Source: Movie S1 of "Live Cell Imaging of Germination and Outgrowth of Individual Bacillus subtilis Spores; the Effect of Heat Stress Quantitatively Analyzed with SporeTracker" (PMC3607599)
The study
The authors build a closed, air-containing microscope chamber and an image analysis program, SporeTracker, to follow single spores and cells of the aerobic bacterium Bacillus subtilis over time.

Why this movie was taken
It belongs to the validation of the chamber, which starts from vegetative cells rather than spores. Exponentially growing cells of the laboratory wild-type strain 1A700 (168, trpC2) from shake flasks are sandwiched between a cover glass and a thin (about 160 µm) agarose pad containing complex tryptic soy broth (TSB) at 2.5% of its standard concentration, at 37°C. No stress is applied. It is a single phase-contrast view through a 100x objective, with no fluorescent marker; cells look dark on a grey background. Series were recorded at one frame per 30 s or 1 min, typically for 4 h or more; the exact interval of this 240-frame file is not stated, and no clock or scale bar is printed.

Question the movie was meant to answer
How do individual vegetative cells behave over time in this chamber on this medium, and at what pace compared with shake-flask cultures?

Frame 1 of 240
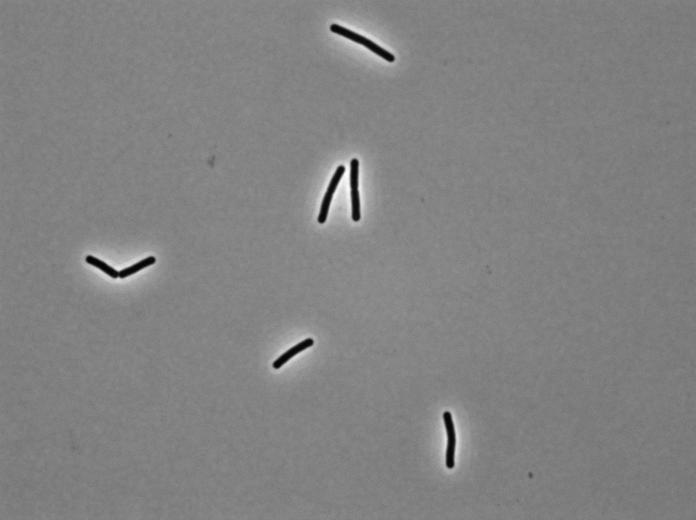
These are vegetative *Bacillus subtilis* rods, caught while still carrying the growth machinery they built in the shake flask. Each cell elongates by inserting new peptidoglycan along its side wall, guided by MreB-family proteins, while its width stays nearly constant. An FtsZ ring then directs a septum across the middle, and autolysins later split that septum so the daughters can part. In this species the septum often closes well before any outline pinches in, so one dark rod in phase contrast may already be two cells.

The population is sparse, with five separate founder sites, and every cell is uniformly phase-dark, as expected for dense, intact cytoplasm; no phase-bright spores are present. The cells sit at different cycle stages, as in an unsynchronised exponential culture. The two arms of the V-shaped pair are the shortest cells, only about half as long as the longest rod, and touch only at their inner poles, so they look like newborn sisters hinging apart after division. The longer rods, some with a slight mid-length kink or notch, are probably near or past septation.

The test is whether oxygen in the enclosed air and the dilute TSB can sustain growth at the flask's pace, and for how long. A single frame cannot show growth rate.

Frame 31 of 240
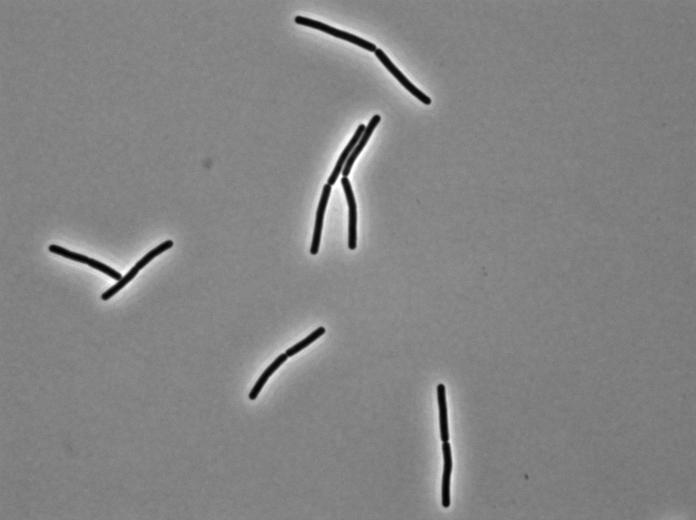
The founders start growing at once but need a short adjustment before reaching full pace, probably while they reset metabolism after the move from flask to pad. In the first ten frames the three lineages that can be measured separately grow at a rate that would double them in roughly 31 to 40 frames; over the next ten this falls to about 25 to 28, and by the end it is 23 to 24. Overall each lineage lengthens about 2.1 to 2.4-fold at near-constant width. The chamber is therefore supplying enough oxygen and nutrients for flask-built cells to keep making biomass. At one frame per minute the final pace is a plausible fast rate; 30-second frames would make it implausibly quick.

Five rods resolve into daughter pairs, the notched member of the central pair among the first and the short lone rod last, probably as autolysins open septa built at different cycle stages. The daughters bend at these joints but stay end to end. The V-pair sisters have not visibly split, though one pushes its pole past the other; their late division fits their being newborn at the start.

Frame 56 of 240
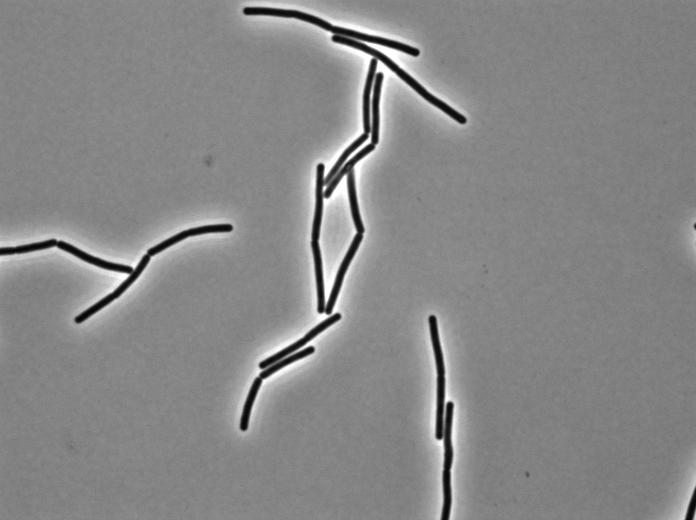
The cells complete another round of growth and division with no sign of slowing. Lineages that remain fully in view lengthen about 2.1-fold, so the doubling time stays near 23 to 25 frames, and dilute TSB and enclosed air are not yet limiting visibly.

The joints now mature in two steps. Joints that first appeared as bends by the previous frame now let go: the right-hand member of the central pair first, around frame 36, and the top sisters within the next two frames, then the lower lone pair and the right-hand pair, and finally the left member of the central pair around frame 50. Autolysins have probably cut the remaining shared wall there, so elongation pushes freed poles side by side. Younger joints, including those newly formed in both arms of the V, still hinge end to end.

The central cells buckle into a diamond before touching the lineage below, so that collision cannot be the cause; growth against surface friction, yielding at weak septa, is likelier. Their paler crossing tips probably reflect overlap or tilt out of focus, not lysis.

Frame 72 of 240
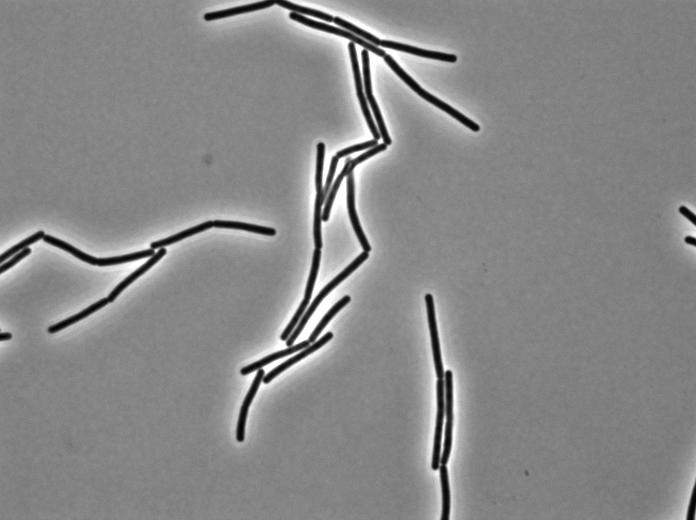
The cells keep growing and dividing, but probably more slowly now. Lineages that remain in view lengthen about 1.4 to 1.5-fold, where the earlier pace predicts nearly 1.6, so the doubling time is drifting toward 30 frames. The isolated right-hand lineage slows as much as the central cluster, so crowding is unlikely to be the main cause. The cells may be exhausting the best amino acids and peptides in the very dilute TSB, although falling oxygen would also fit; these frames cannot separate them.

Septation and wall splitting continue. The joint in the V's right arm opens early, and its daughters slip past each other, while new hinges appear in the middle of older rods. In the lower lineage a joint folds sharply as the diamond's growing tips press against it, so contact force probably helps bend a septum already weakened by autolysins. The pale overlapping cells remain intact and elongate, which further argues against lysis.

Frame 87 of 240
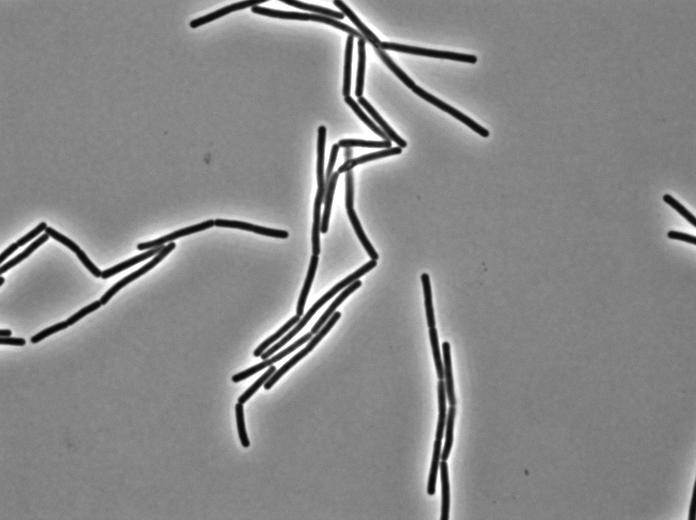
The cells are slowing further, turning the earlier hint into a clear trend. Traceable strands lengthen only about 1.2 to 1.3-fold, so the doubling time is now roughly 40 to 55 frames, against about 25 at the start. The isolated right-hand lineage slows too, so a shared limit remains likelier than crowding. Probably the best amino acids and peptides are running low and the cells are cutting ribosome synthesis, but falling oxygen would still fit.

Division continues as elongation slows. New pale joints appear in both strands of the right-hand lineage and in the V's lower arm, where septa from rounds already under way are probably maturing. In the top lineage an older joint lets go and the freed poles slide past each other.

Growth still does mechanical work. The paired upper chains fold into a sharper zigzag, the lower tail bends at its joint, and the diamond's tips slide along the neighbouring cells, aligning into a bundle.

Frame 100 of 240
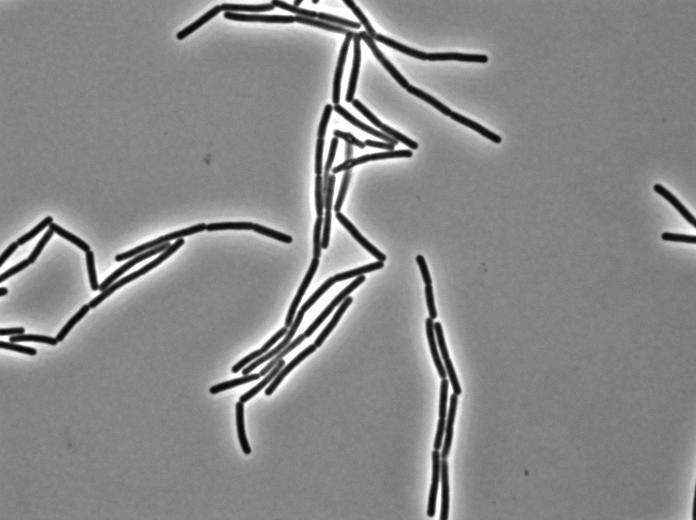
The cells now divide faster than they rebuild length, so the rods are getting shorter. Strands I can trace lengthen only about 1.13 to 1.2-fold, putting the doubling time at roughly 50 to 70 frames, so the slowdown continues without arrest. Yet new joints split many long rods into halves: the outermost cell of the V's right arm gains about a fifth in length and then bends at mid-cell, and both lower arms of the top lineage hinge at new sites. These septa were probably started under faster growth. In other work, *B. subtilis* also divides at a smaller size in poorer medium, partly because UgtP inhibits FtsZ less, which would fit nutrient depletion but does not exclude falling oxygen.

Residual growth still folds chains: a rod in the V's left arm kinks sharply, and a nearby older joint lets go so its poles slide past each other. In the central cluster, the free upper tip creeps up to the zigzag chain. Its pale overlapping cells remain intact.

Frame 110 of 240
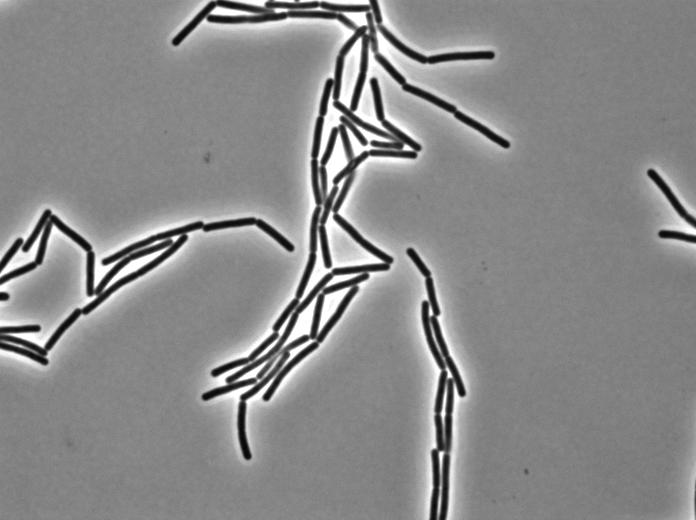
The cells keep growing, but on a smaller budget. Exposed cells in the top lineage and in the V's right arm lengthen about 1.1-fold over ten frames, so the doubling time is now roughly 60 to 80 frames. This decline is gradual across separate lineages, as expected if cells are retuning metabolism and ribosome production to a shared, shrinking supply, although oxygen and nutrients still cannot be told apart.

Wall splitting continues, and chains loosen at weakened septa. The outer rod of the central zigzag hinges progressively until its free half swings outward, a strand just below folds sharply, and in the V's left arm a joint lets go late and its poles slip apart.

In the central cluster, the two crossed upper cells abruptly disengage about midway; one swings alongside the zigzag, and both darken where they had overlapped. Compressive stress probably built up as they grew until they slid off each other. Their recovered contrast strengthens the overlap-or-tilt reading and argues against lysis.

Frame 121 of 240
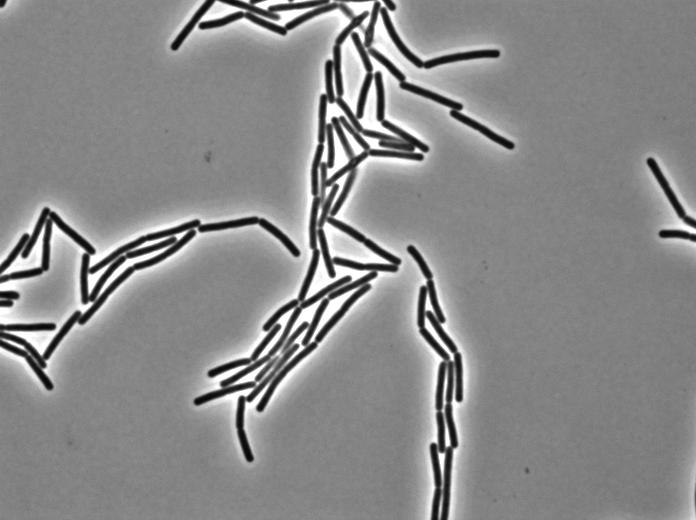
The cells may be settling onto a slower growth rate rather than stopping: exposed rods in the top lineage and the V's right arm lengthen about 1.1 to 1.15-fold, a doubling time of roughly 55 to 80 frames and little different from the last interval. They may be living on poorer substrates left in the TSB, or on limited oxygen; the short interval cannot establish a true plateau.

Wall splitting still frees daughters. Around the midpoint, a joint in the top lineage's lower right arm lets go and its poles slip past each other. At about the same time, the lower rod of the central cluster's outward wedge detaches from the strand below, and their freed poles then overlap. A joint in the V's left arm opens later. The lower tail and the wedge's upper rod develop mid-cell hinges, consistent with septa maturing.

Slow elongation still buckles chains, folding the top lineage's left strand and the upright chain beside the cluster. No cell visibly lyses or becomes phase-bright.

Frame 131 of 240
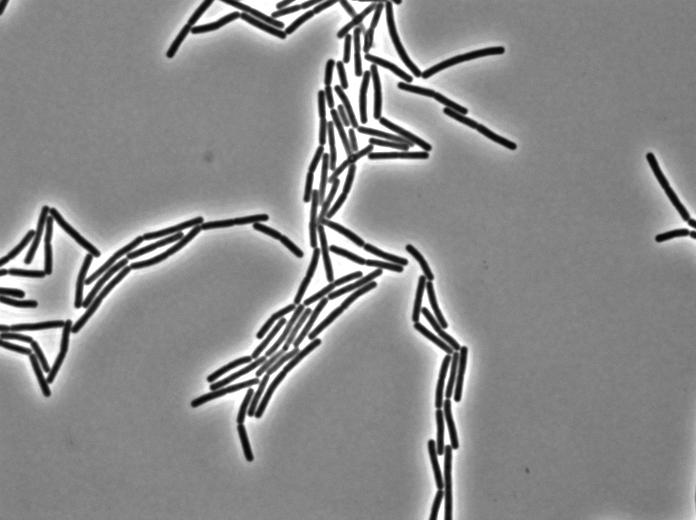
The cells hold the slower pace: exposed rods in the top lineage's lower right arm and the V's right arm lengthen about 1.09 to 1.15-fold, a doubling time of roughly 50 to 80 frames. Three similar intervals now make a lower, fairly steady growth rate more convincing than a slide toward arrest, though they do not show whether nutrients or oxygen set it.

Many septa begun earlier probably now reach final wall cleavage. A joint in the upright strand beside the central cluster releases first, and its rod swings outward. About midway, the outer joint of the V's right arm lets go and its poles slip past each other; a rod in the V's lower part also detaches and swings upright. The zigzag's outermost lower rod comes free last. Daughters of earlier divisions already show mid-cell bends, so the division cycle continues.

The lower rod of the central wedge folds up alongside its partner, so loosened chains pack into parallel rows, probably relieving growth stress.

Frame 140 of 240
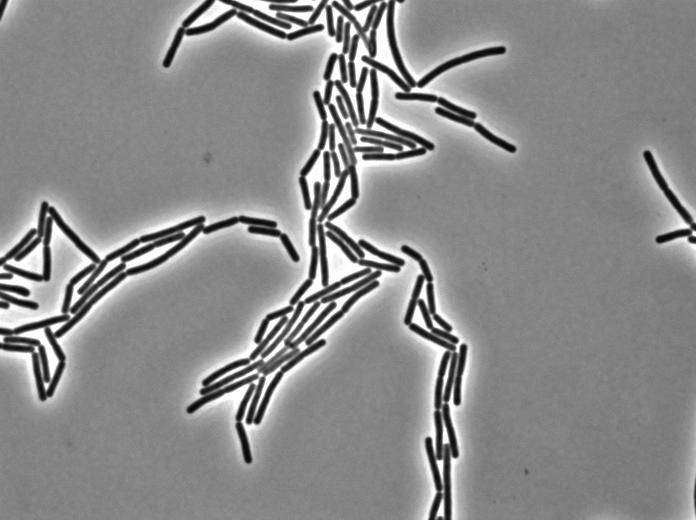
The cells are now completing a fairly coordinated round of septum maturation while still growing slowly. Both rods of the V's right arm, daughters of the joint that released last interval, fold at mid-cell within a few frames of each other, and the top lineage's lower right arm shows the same paired joints. Sister cells probably started their septa at similar times because they shared a birth and similar size. Exposed rods lengthen about 1.06 to 1.14-fold, a doubling time of roughly 50 to 100 frames; that spread leaves further gradual slowing possible but not shown.

In the central cluster, an oblique cell linking the upright strands to the wedge bends at mid-cell, then abruptly separates about two-thirds through. One half aligns with the wedge and the other with the upright strands, probably because built-up growth stress broke an autolysin-weakened septum. Just below, strands on both sides buckle outward at their joints. The overlapped cells there are paler but intact, consistent with stacking or tilt.

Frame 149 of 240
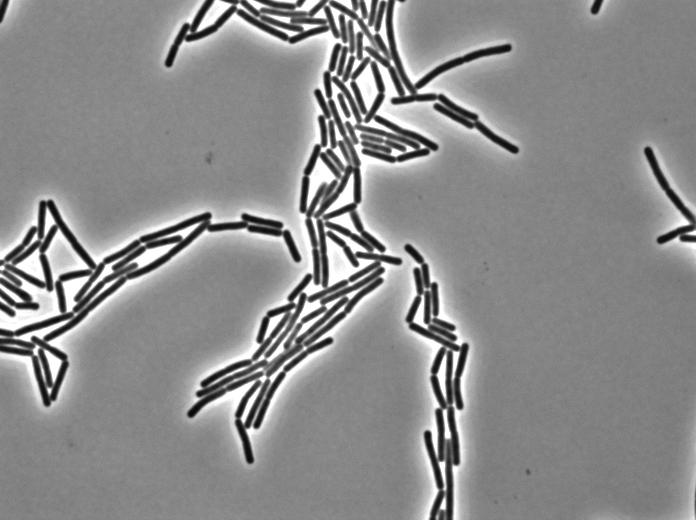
The cells cash in much of last interval's septum maturation as separation, while mass growth stays slow: exposed rods lengthen only about 1.05 to 1.12-fold, a doubling time near 55 to 120 frames.

Little moves at first, then rearrangements follow one another from about midway. The hairpin atop the long descending chain comes apart into staggered parallel rods, and a frame or so later a paired side branch below the central cluster's buckled strands lets go and one rod swings upward. The inner joint of the V's right arm opens more gradually, its poles slipping past each other by the end. The wedge's lower rod also folds at mid-cell. Autolysin-weakened septa failing under stored growth stress would explain each release. The events come close together but not in the same frame, so separate joints reaching their breaking point in the same round of division is enough to account for them.

New notches in the long curved rod of the top lineage and in the right-hand rod suggest that septation continues. No cell visibly lyses or turns phase-bright.

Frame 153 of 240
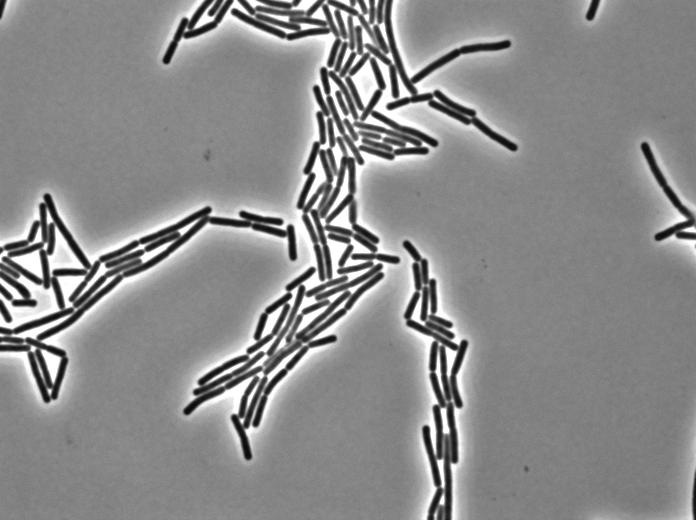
Septa weakened over the last rounds keep turning into hinges and releases, while too few frames have passed to measure the slow elongation reliably.

Most of this is progressive: a cell below the central cluster's upright strands folds ever more sharply at mid-cell, then its lower half breaks away and swings across. A side rod of the lower strands likewise bends outward, probably as autolysins thin the wall over a completed septum. The terminal cell of the V's right arm swings upright over several frames, pivoting at its inner joint, while the cells behind it straighten gradually into line.

The central cluster yields more abruptly in the last step, when its rods turn across and largely close an open space between strands; at about the same time the top lineage's notched curved rod becomes a clear two-cell hinge. Stored growth stress probably supplies the force. Because the V's arm had already straightened before this step, the lineages do not all move together, and each joint may simply be failing on its own. The cells stay dark and intact.

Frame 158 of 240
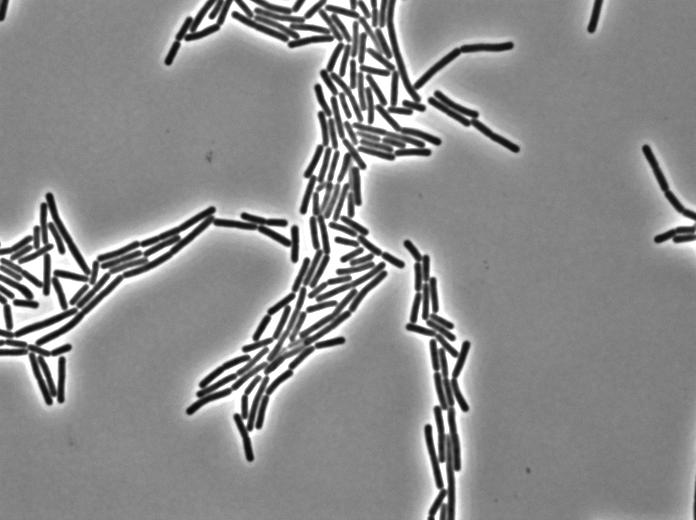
The cells relieve growth stress by breaking old joints one after another, in a staggered order that needs no shared trigger.

In the central cluster, rods first pivot into the open pocket between strands and fill it. Around midway, the top lineage's lower right arm comes off the short cells anchoring it to the cluster, and in the V's lower part the triangular hairpin springs open, leaving one rod free. Later, the upright chain's bowed outer rods give way and an oblique cell swings into parallel rows. The paired strands just below bend at their joint, then separate, their lower halves turning to line up with the strands beneath. Autolysins probably thinned these walls gradually, while slow elongation loaded them until they failed.

New hinges in the top lineage's left strand and the right-hand curved rod show division continuing. Cells look paler the more tightly they are surrounded by others, so much of this is probably phase-contrast shading in dense packing, with tilt or overlap in places, and they remain intact. The interval is too short to resolve the growth rate.

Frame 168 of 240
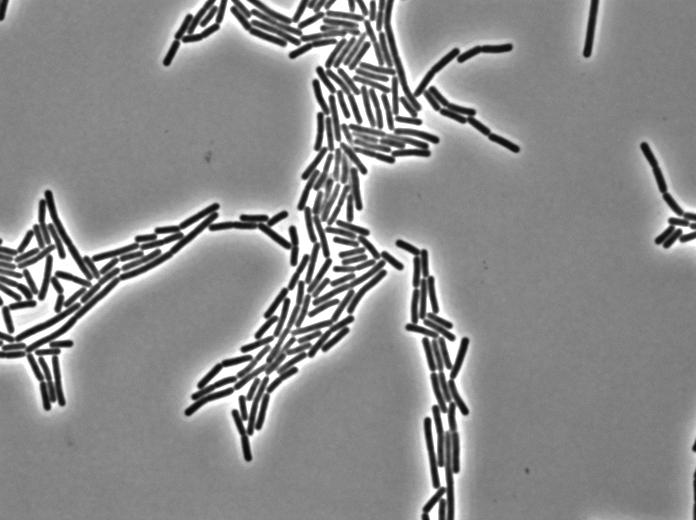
The cells keep separating at old septa and are breaking their chains into shorter, more parallel rods, while mass rises only slowly. A few exposed rods lengthen about 1.05 to 1.1-fold, a doubling time of very roughly 70 to 140 frames, so growth persists, but further slowing is not proven.

In the V's right arm, an outer rod kinks sharply almost at once. A joint in the arm's upper strand then lets go around midway, and one freed rod swings outward before settling alongside its neighbours. In the central cluster, a protruding side rod folds in against its strand. Late on, a joint in the top lineage's upper right arm opens and its poles slip apart. Autolysins probably weaken each wall at its own pace, which again favours local failure over a shared trigger.

Septation from earlier rounds still surfaces as new joints in the right-hand curved strand and in the V's lower rods, yielding short daughters. None visibly lyses.

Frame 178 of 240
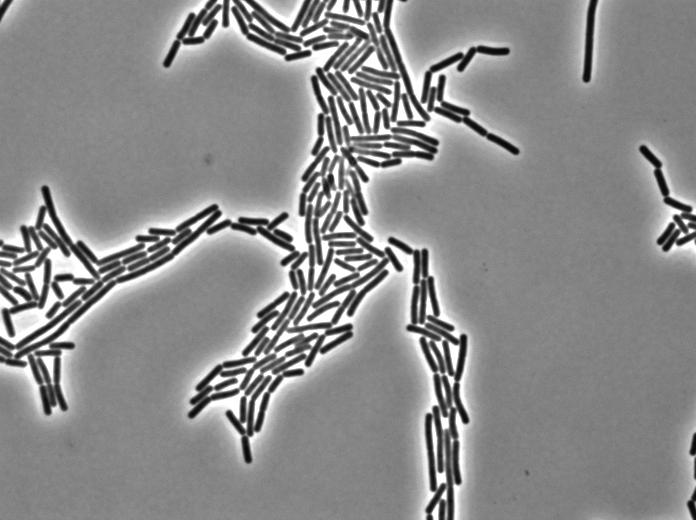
The cells still grow slowly but keep converting old septa into free poles, so strands give way to short, staggered rods. Exposed rods lengthen about 1.05 to 1.1-fold, little changed from before, and a chain entering from beyond the field keeps pushing its tip inward, so growth has not stopped.

At the end of the V's right arm, the terminal cell folds in first and lies alongside its neighbour. Around midway, a joint farther back lets go, the isolated right-hand strand kinks, and short rods at the base of the top lineage's lower right arm swing upright. The matching upper arm then hinges at its base. Last, strands in the lower cluster shift abruptly into staggered stacks.

In the crowded neck of the cluster, a very dark segment appears midway and persists, probably a cell squeezed over a neighbour or tilted upright. Its neighbours look pale, as tightly packed cells do elsewhere in the cluster, probably from phase-contrast shading rather than any loss of contents.

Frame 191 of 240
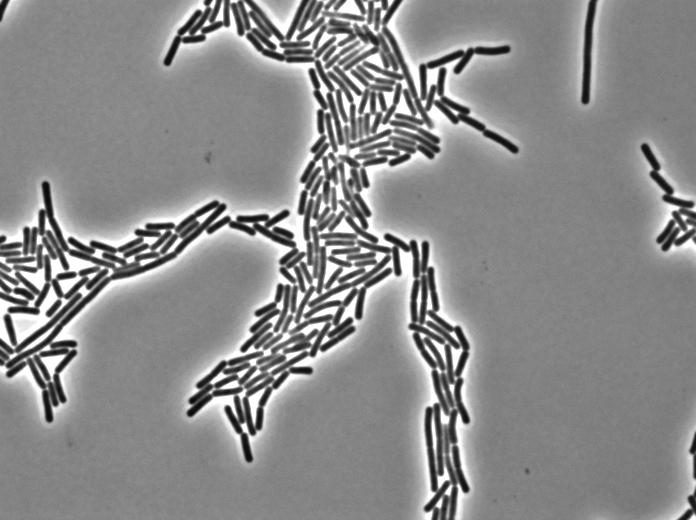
The cells keep turning slow growth into chain breakup, now along the edges of the bundles. A few exposed rods lengthen only about 1.03 to 1.1-fold in thirteen frames, no faster than before and perhaps slower, so growth persists on a small budget. The chain from beyond the field still pushes its tip inward, but at only about two thirds of its previous speed, which supports a further slowing that single short rods cannot resolve.

In the V's lower branch, one rod folds at its joint over several frames, the gradual yielding expected of a thinning septum. Around midway, the upper strand of the V's right arm gives way at its base and its rods slide into a staggered row. At about the same time, the long outer strand of the top cluster kinks. These lineages do not touch directly here, so this is most simply a coincidence.

Later, an outer rod of the descending chain bends at mid-cell, consistent with a septum begun earlier. The neck also loosens as rods on its flank shift outward. No cell visibly lyses or turns phase-bright.

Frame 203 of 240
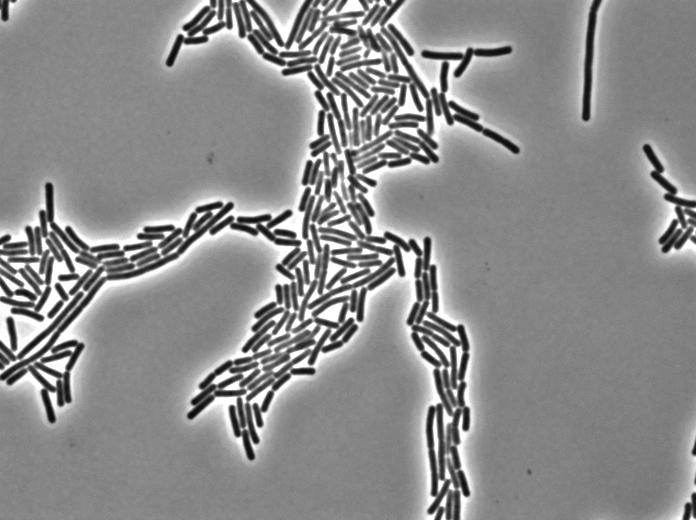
The cells keep growing slowly and keep spending that growth on breaking chains. Exposed rods lengthen only about 1.03 to 1.1-fold in twelve frames, much like before, so growth has not stopped. The strand from beyond the field advances its tip slightly more slowly than in the last interval and without visibly breaking. Its tip probably sums the small elongation of many cells, making it a more sensitive sign of growth than any single rod.

The yielding starts in the crowded neck, where flank rods shift within a few frames and one then swings outward at its free edge. In the forked branch beside the upper cluster, the upper rod comes off its upright neighbour and straightens into line with the next cell. An open pocket widens in the lower cluster as its edge strands buckle outward. Later, older rods in the descending chain resolve into shorter daughters, probably as autolysins finish splitting septa started earlier. Freed rods also settle into parallel rows in the strand reaching toward the neck. No cell visibly lyses or turns phase-bright.

